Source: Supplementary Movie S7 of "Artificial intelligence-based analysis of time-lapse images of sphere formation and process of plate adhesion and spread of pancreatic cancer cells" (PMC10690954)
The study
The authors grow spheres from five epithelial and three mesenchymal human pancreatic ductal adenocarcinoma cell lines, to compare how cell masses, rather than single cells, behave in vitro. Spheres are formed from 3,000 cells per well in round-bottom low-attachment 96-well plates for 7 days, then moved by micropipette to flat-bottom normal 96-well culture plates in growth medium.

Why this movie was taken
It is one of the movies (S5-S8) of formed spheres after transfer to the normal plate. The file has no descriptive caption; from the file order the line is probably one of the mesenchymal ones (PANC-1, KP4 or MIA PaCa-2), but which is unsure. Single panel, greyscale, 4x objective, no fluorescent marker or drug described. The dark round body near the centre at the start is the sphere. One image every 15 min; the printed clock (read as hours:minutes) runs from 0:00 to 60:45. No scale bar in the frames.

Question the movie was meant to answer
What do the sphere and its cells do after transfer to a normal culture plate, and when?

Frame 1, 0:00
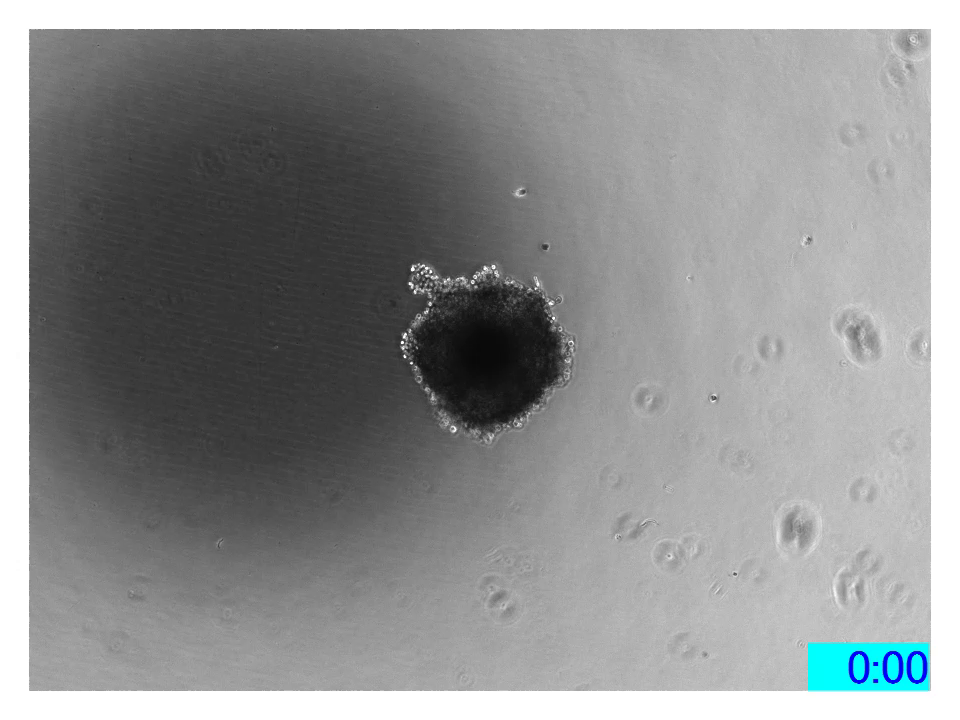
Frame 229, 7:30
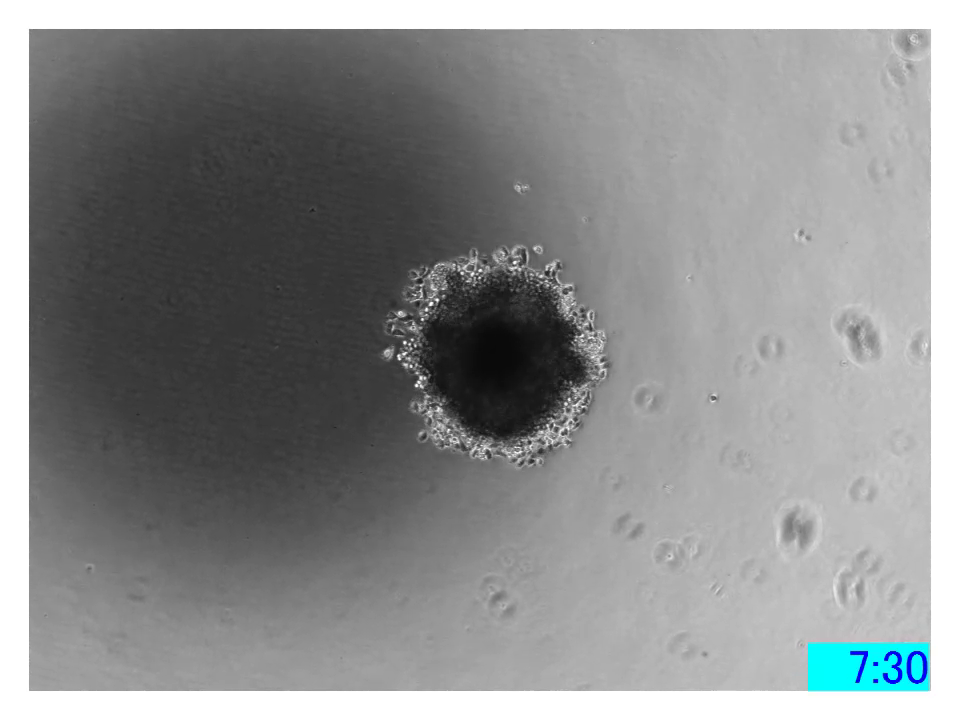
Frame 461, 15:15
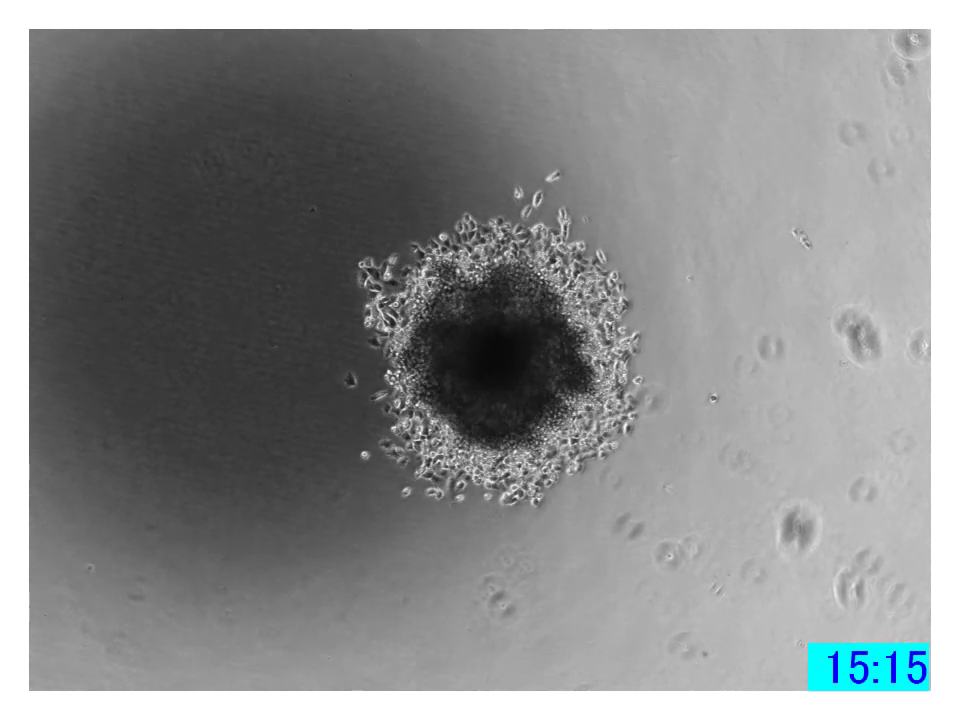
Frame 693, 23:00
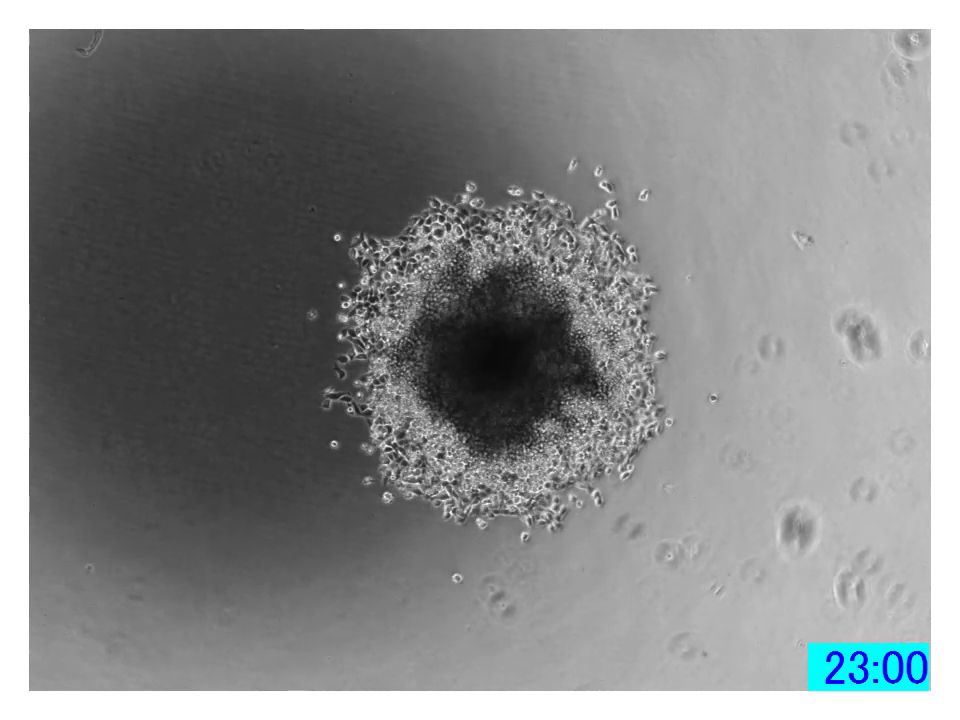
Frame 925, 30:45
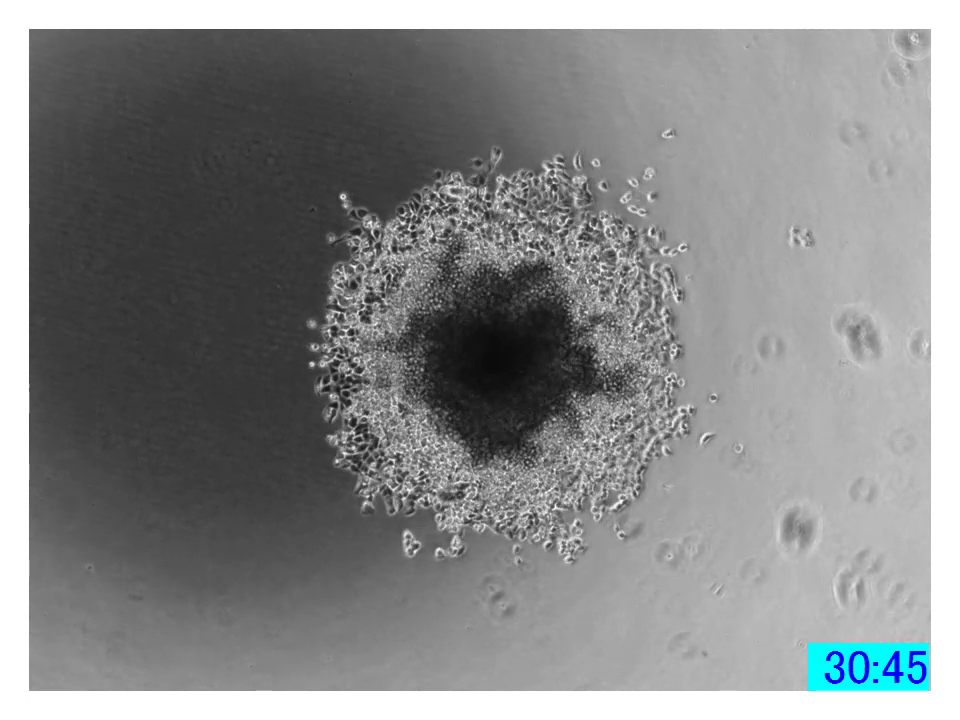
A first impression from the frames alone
Both satellite thick patches arise where the sphere already had protrusions in the first two hours. Frames: the grape-like cluster at 0:00 lies at nearly the same place on the plate as the faint strand seen from about 22:30 and the separate patch seen from about 46:15. The opposite flank's bud (by 1:45) lies in line with the later arm and with the clump that was separate by 34:30. The notes linked only the bud to its clump and treated the cluster as merged into the ring. Inference: local cohesive units formed during the low-attachment week may survive attachment and act as nodes that crawling cells flow around, so the later star shape may be partly preset rather than random.

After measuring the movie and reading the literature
Early lumps on a sphere become later patches
In one spreading pancreatic cancer (KP4) sphere, two of three late thick patches can be followed back to an early lump (a cluster present at plating and a bud that mostly swelled afterwards), but the third patch and the lower arms cannot, so the late star shape is not shown to be preset.

The tests that would settle this, marking rim cells at transfer and comparing angles across many spheres, cannot be run on one unlabelled sphere. The within-sphere angular test was null.

When a cancer cell sphere is placed on a sticky plate, cells crawl out and leave a thick dark core. In this KP4 sphere the core becomes star-shaped with thicker patches beside it. The first reader proposed that both patches come from lumps the sphere already carried. I count three patches, and 2 of 3 trace to an early lump.

The upper-left link is better than the first reader knew. The grape-like cluster at time zero is pulled against the core by about 5 h but does not visibly dissolve: a compact knot can be seen in closely spaced frames from 157 to 301, least clearly around 181-237, then a strand and a pale patch. Blob tracking both ways joins the sites. The patch ends about 46 px from the start, so "same place" is approximate.

On the right, a shallow swelling sharpens into a bud by 1:45, an arm by about 14 h and a clump beyond it by about 34 h. The bud mostly swelled after transfer, so a low-attachment origin is shown for only 1 of the 2 lumps. Tracking forward from the bud stays on the arm's base, so core cells may have supplied the clump.

Against a preset star: the third patch leaves the right flank where only a shallow swelling was nearby, lower arms come from a smooth-looking edge, 2 of 4 early rim peaks gave no satellite, and early and late outlines did not correlate. That contour misses the palest patches, so it is a weak negative. Two patches moved slower than most of the ring and one did not, in a flow field that failed its debris control; "cells flowing around nodes" is untested.

None of 3 other plated-sphere movies shows such patches, and none is known to be KP4. Video 8's core outline fades from r 0.96 at 12 h to 0.45 at 60 h: lasting shape is ordinary in a slowly shedding mass.

The paper shows this sphere in Figure 6 and appears to outline the patches as sphere area without discussing their origin. Grape-like KP4 spheres were already described (PMC7990961). What remains is a case of local persistence of thick regions in one sphere, with cell lineage and cause untested. The authors imaged ten spheres per line, which would allow the angle test.

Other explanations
1. Core cells stream out through arms and the early lump only marks the site (about 45%, overlaps with the regional reading). For: strand base grades into the core; forward tracking from the bud stays on the arm base. Against: upper-left knot visible at all frames sampled.
2. Chance alignment of several lumps with several arms (about 20-25%). For: no global angular correlation, third patch and lower arms without a clear early bump, 2 of 4 early peaks without a satellite. Against: frame-to-frame continuity in the two cases.
3. Drift, focus or the shaded disc creating the patches (under 5%). Against: small drift, cellular texture inside the patches, and the authors' own image shows them. The disc does spoil segmentation on the left.

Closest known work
Nearest: PMC10690954 (opened), the source: same sphere, patches visible and apparently outlined; origin not discussed. PMC7990961 (opened, passages): KP4, PANC-1 and MIA PaCa-2 spheres are irregular, grape-like and loosely attached; the passages read contain no plated-sphere time lapse. PMC12442610 (opened, passages): spheroid spreading as active wetting with core-edge coupling in breast cells; passages read do not follow initial bumps. PMC8358442, PMC6137025, PMC5802492: search abstracts only (dysmorphic clusters, multicellular detachment, grape-like aggregation). Left as new: only the tracing of 2 of 3 patches to early lumps in one sphere. Search was 6 title/abstract queries, so absence elsewhere is not shown.

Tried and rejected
Ratio-to-background core outline: failed on the shaded left. First rim segmentation filled the window, giving NaN correlations, discarded. Optical-flow backtracking: a debris control meant to be static was falsely carried from (545,245) to (531,292), and control ring points also ran straight inward, so it cannot discriminate origins. Its path for the third patch is likewise not used as lineage evidence. The blob tracker is attractor-prone: many unrelated seeds fell onto the same few early minima, for example lower-arm seeds onto the smooth edge at 91 deg, so it supports but does not replace visual continuity. The forward bud track failed to reach the clump.

